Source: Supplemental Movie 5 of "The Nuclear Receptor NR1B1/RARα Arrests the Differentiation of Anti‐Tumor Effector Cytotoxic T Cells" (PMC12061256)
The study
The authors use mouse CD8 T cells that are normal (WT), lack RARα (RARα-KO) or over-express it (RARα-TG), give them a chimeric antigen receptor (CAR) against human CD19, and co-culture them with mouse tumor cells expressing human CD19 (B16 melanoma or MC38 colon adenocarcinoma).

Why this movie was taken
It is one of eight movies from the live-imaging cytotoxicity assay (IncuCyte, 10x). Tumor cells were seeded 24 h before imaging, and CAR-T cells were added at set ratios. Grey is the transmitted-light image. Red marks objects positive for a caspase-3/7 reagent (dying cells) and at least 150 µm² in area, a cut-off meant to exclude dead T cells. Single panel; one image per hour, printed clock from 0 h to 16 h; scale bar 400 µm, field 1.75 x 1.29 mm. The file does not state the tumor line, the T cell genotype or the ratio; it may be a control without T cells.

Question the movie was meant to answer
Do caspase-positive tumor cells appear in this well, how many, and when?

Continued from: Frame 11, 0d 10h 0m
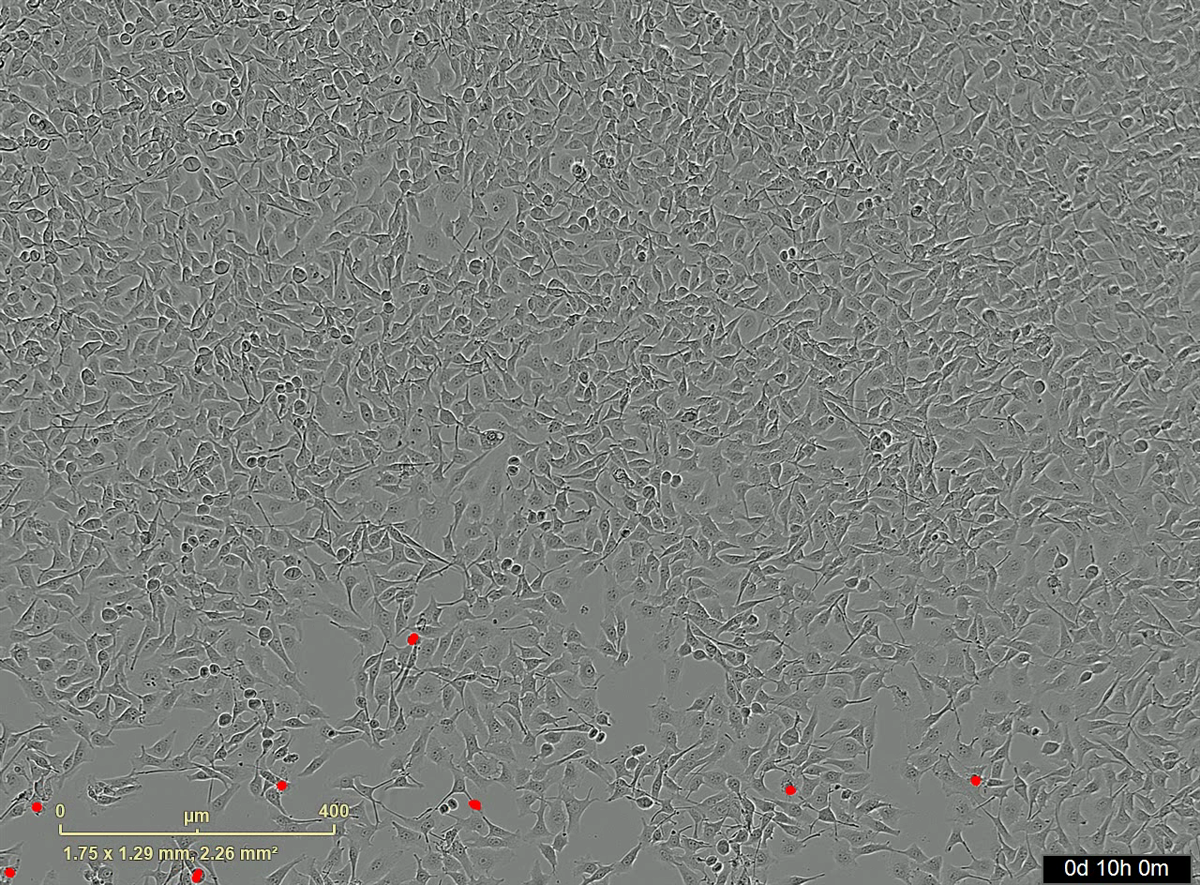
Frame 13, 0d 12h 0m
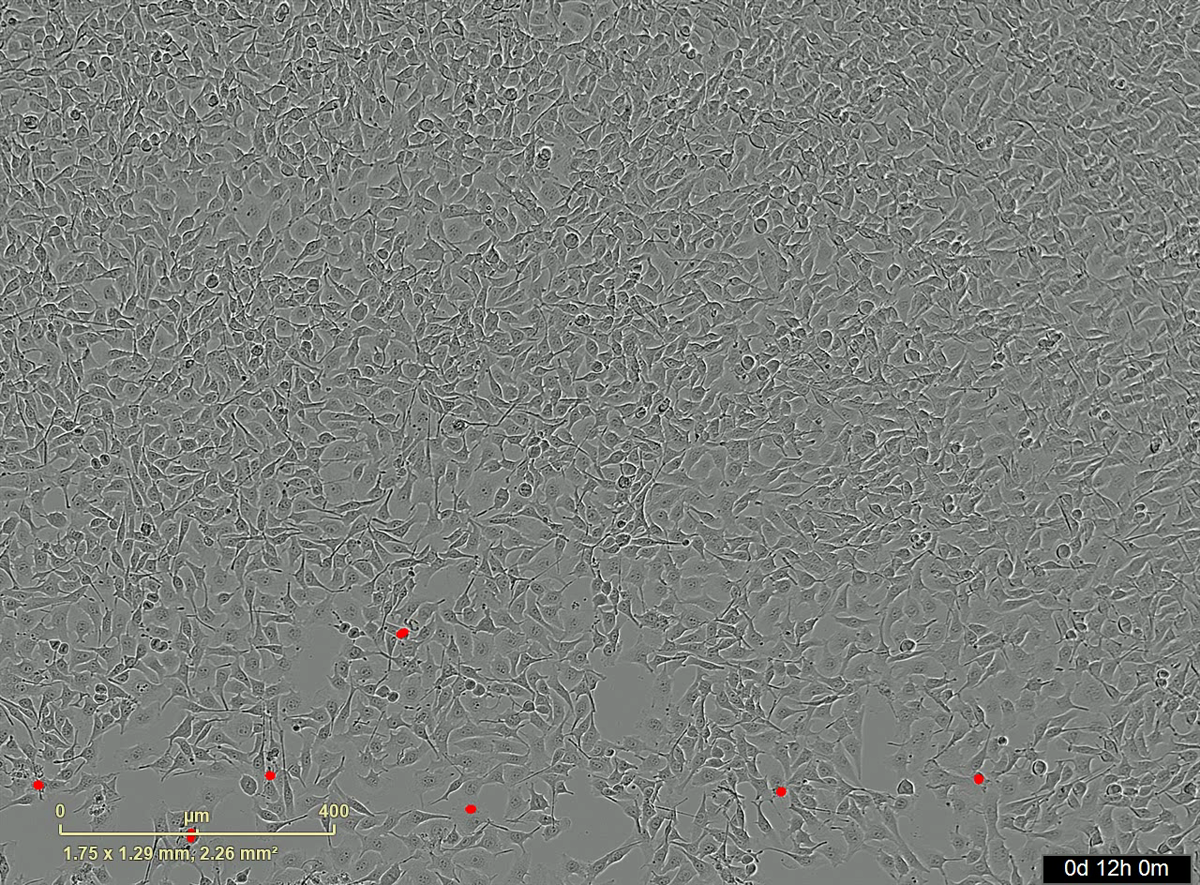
The tumor layer keeps filling its open spaces while caspase-driven death stays sporadic. The count drops from 8 to 5 at 11 h and returns to 7 at 12 h, but this is not fresh killing: the two positives that return lie close to bodies seen at 10 h, as expected of remnants crossing the size cut-off or, for the one near the field edge, slipping out of view. The edge body first seen at 10 h does not return, so it adds no evidence for new death. The other five positives persist among attached cells.

Tissue shift is small, so the narrowing of gaps in the sparse half reflects real migration and spreading. The cell with the plate-like bar is no longer round by 11 h, consistent with completed division, though I cannot trace its daughters. New caspase-negative round pairs border the gap by 12 h. Twelve hours without recruitment or visible T cells makes a no-T-cell control very likely, since companion wells with T cells hold about 540 to 880 positives by now.

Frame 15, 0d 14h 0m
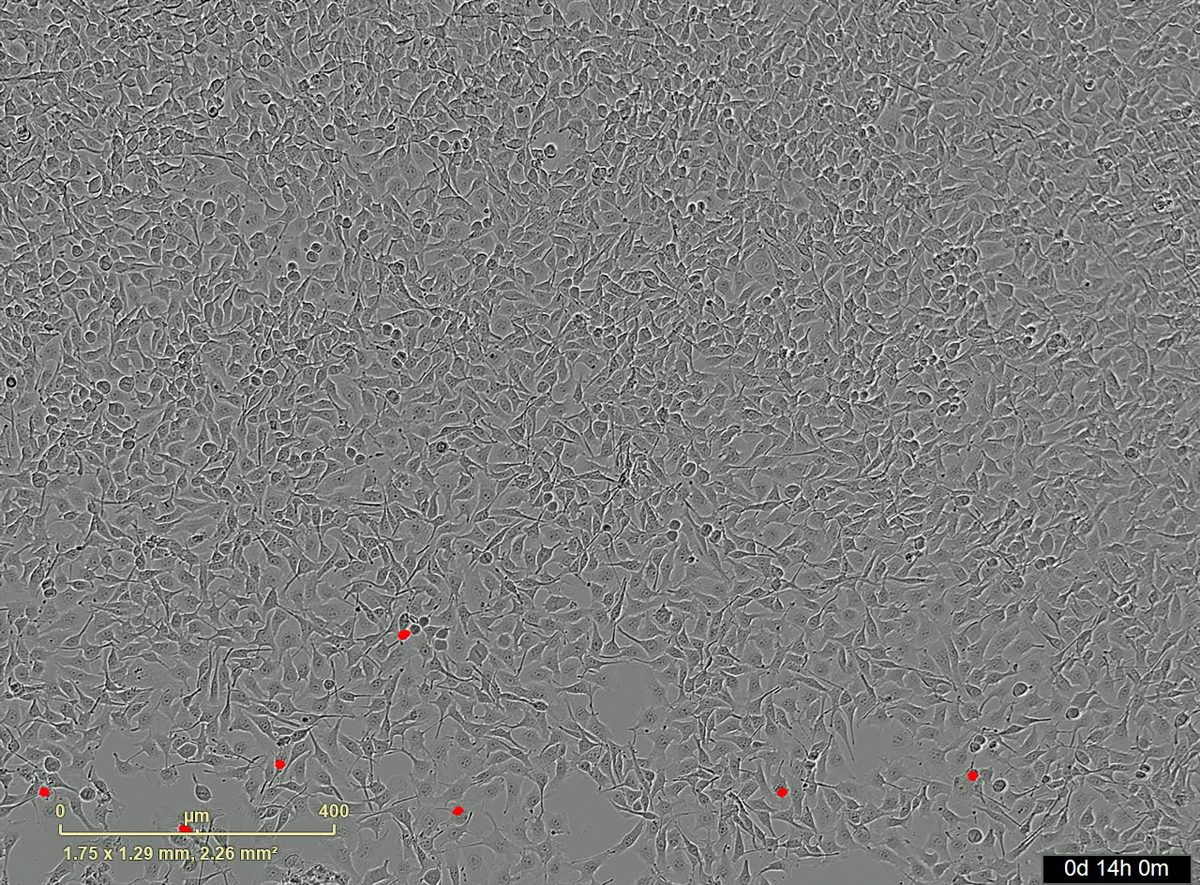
The tumor layer keeps dividing and closing its gaps, while caspase-driven death stays flat. All seven positives at 14 h match the seven at 12 h in nearly the same places. One dropped out at 13 h and returned, as expected of a remnant near the size cut-off, so no new death is visible.

The clearest change is that a gap beside one of these remnants, open at 12 h, is narrower at 13 h and almost filled by spread cells at 14 h. Migration and spreading probably do most of this, and division supplies cells. The largest remaining gap, which lies closer to the sparse edge than the central gap that filled earlier, shrinks by only about a quarter.

Caspase-negative round cells and pairs are now more numerous, especially in the dense half. At about 15-20 µm they look like tumor cells, probably mitotic or newly divided, although crowding may also round some up. Several lie right against the remnant by the filled gap without becoming positive, so death is not spreading there. With no T cell population visible, a no-T-cell control remains favored.

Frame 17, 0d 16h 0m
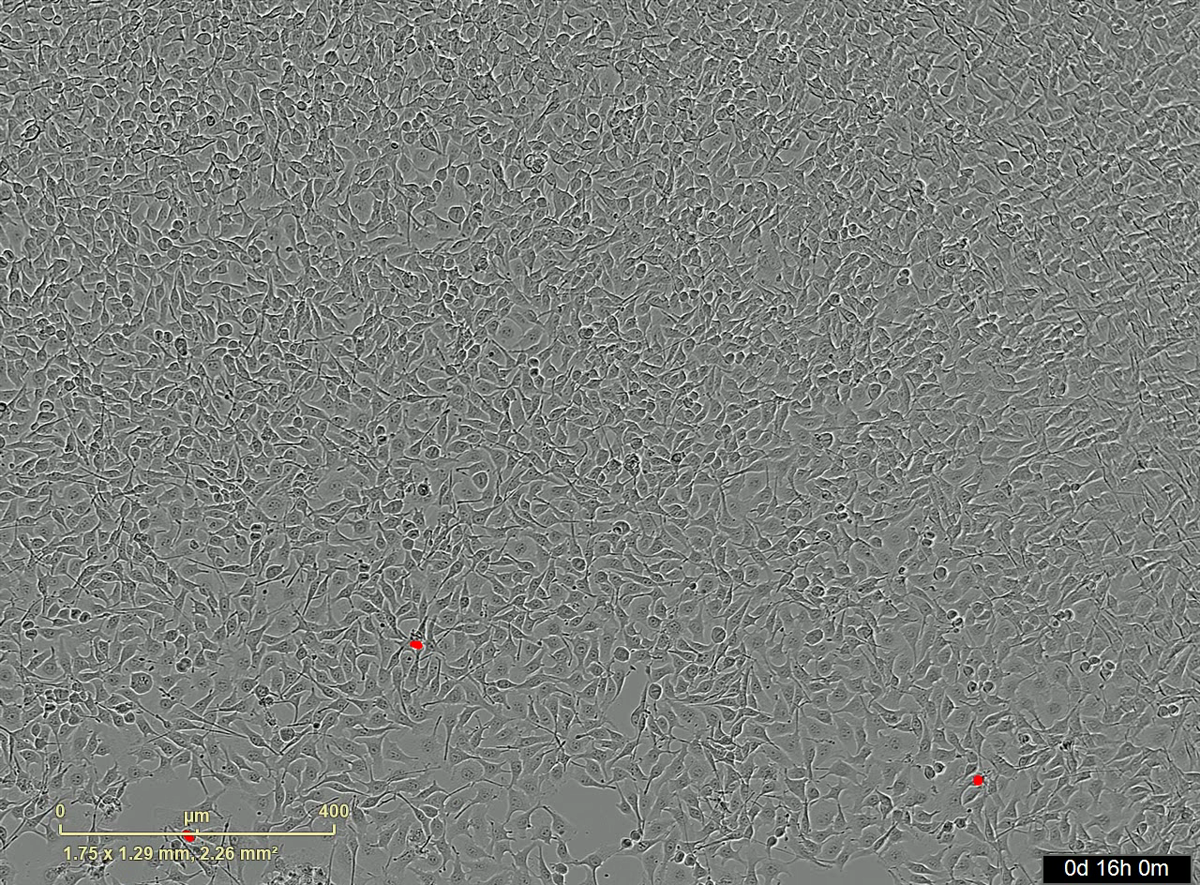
The tumor layer ends the movie still dividing and closing its gaps, while its apoptotic remnants lose detectable caspase signal. The count falls from 7 to 3 by 15 h and stays there. All three match older bodies, and one is probably the rounded cell that turned positive at 3 h, so no new death is visible. Tissue shift is too small to have carried the other four out of view. Probably they fragmented, leaked reagent, detached or shrank below the size cut-off, though some could recross it later.

Most of the round cells that touched the remnant by the filled gap at 14 h have given way to elongated, attached cells by 15 h, supporting mitotic rounding there rather than dying or crowded-out cells. Fresh caspase-negative pairs appear elsewhere. The largest remaining gap has narrowed to a slit, probably through migration and re-spreading daughters.

Overall, caspase-positive objects peaked near 30 at 1 h and dwindled to 3, while companion wells covered with T cells climbed to about 700 to 850. With no T cell population visible at any hour, this well is very probably a no-T-cell control showing early background death. Only a very small number of hidden effectors cannot be excluded.

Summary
The system is a layer of CD19-bearing mouse tumor cells whose growth is balanced against caspase-driven death. Known CAR-T killing works through granzymes or, more slowly, Fas ligand, which activate caspase-3/7 (PMC6470706, PMC10837176), but no T cell population is visible here. In three companion wells on the same 16 h schedule, T cells are absent at 0 h and carpet the layer by 1 h.

At 0 h, probably a baseline before any addition, the cells were attached, partly retracted and caspase-negative. By 1 h about 30 objects were positive, nearly all in the sparse half and mostly where ordinary attached cells had stood, while most living cells had spread flatter. Positives then fell to about 18 at 2 h and 12 at 4 h, and hovered between 5 and 10 from 5 to 14 h. Most were persistent remnants that flickered across the size cut-off or left and re-entered view. The clearest later death was a rounded cell, negative at 1-2 h, that turned positive at 3 h. Three positives remained at 15-16 h.

Meanwhile, caspase-negative cells rounded up, paired and probably re-spread as daughters. One showed a clear plate-like bar at 10 h. Migration, spreading and probably division closed the gaps: the central one was largely occupied by 6 h, another nearly filled by 14 h, and the largest remaining one was a slit by 16 h. Field shifts exaggerate or hide some density changes.

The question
Yes, caspase-positive objects appear, and most are probably dying tumor cells: none at 0 h, a peak near 30 at 1 h, 12 at 4 h, 7 at 8 h and 12 h, and 3 at 16 h. For detectable objects the movie answers whether, how many and when clearly, but for deaths only partly. These are snapshots above a size cut-off, not cumulative deaths; remnants flicker across the threshold, field shifts change which cells are counted, hourly frames blur onset, and the reagent may not have been present at 0 h.

The cause is not CAR-T killing on any visible scale. The companion wells with T cells begin with similar counts (6 to 43 at 1 h) but climb to about 300 to 1,100 at 8 h and 700 to 850 at 16 h, whereas this well declines and its layer keeps growing. It is therefore very probably the no-T-cell control, and it gives the background death. The file does not say so, and a very few effectors could be missed. Genotype effects cannot be judged from this well.

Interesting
1. Death was concentrated in the sparse half at 1 h. Sparse cells may lack survival signals from neighbors, or suffer more from handling. The pattern is clear, the cause uncertain. Test: plate at graded densities, with and without mock addition, adding reagent beforehand and imaging every 5 minutes.

2. Some caspase-positive remnants persisted for hours among attached cells, and a few moved relative to the tissue by 10 h. One granular clump lost and regained its mark several times while staying in place among the cells. Tumor cells may drag remnants or engulf them. I am fairly confident they persist, but engulfment is a guess. Test: membrane-labeled confocal imaging with a pH-sensitive dye in the dying cells, with and without blocking phosphatidylserine recognition.

3. Retracted cells spread within an hour, before the gaps narrowed, and the companion wells did the same, so T cells are not needed. This could be adhesion and cytoskeletal recovery from cooling or medium change. I am confident of the shape change, not its trigger. Test: compare undisturbed, cooled and medium-changed wells using an actin reporter. Blocking division would then show how much gap closure needs migration alone.

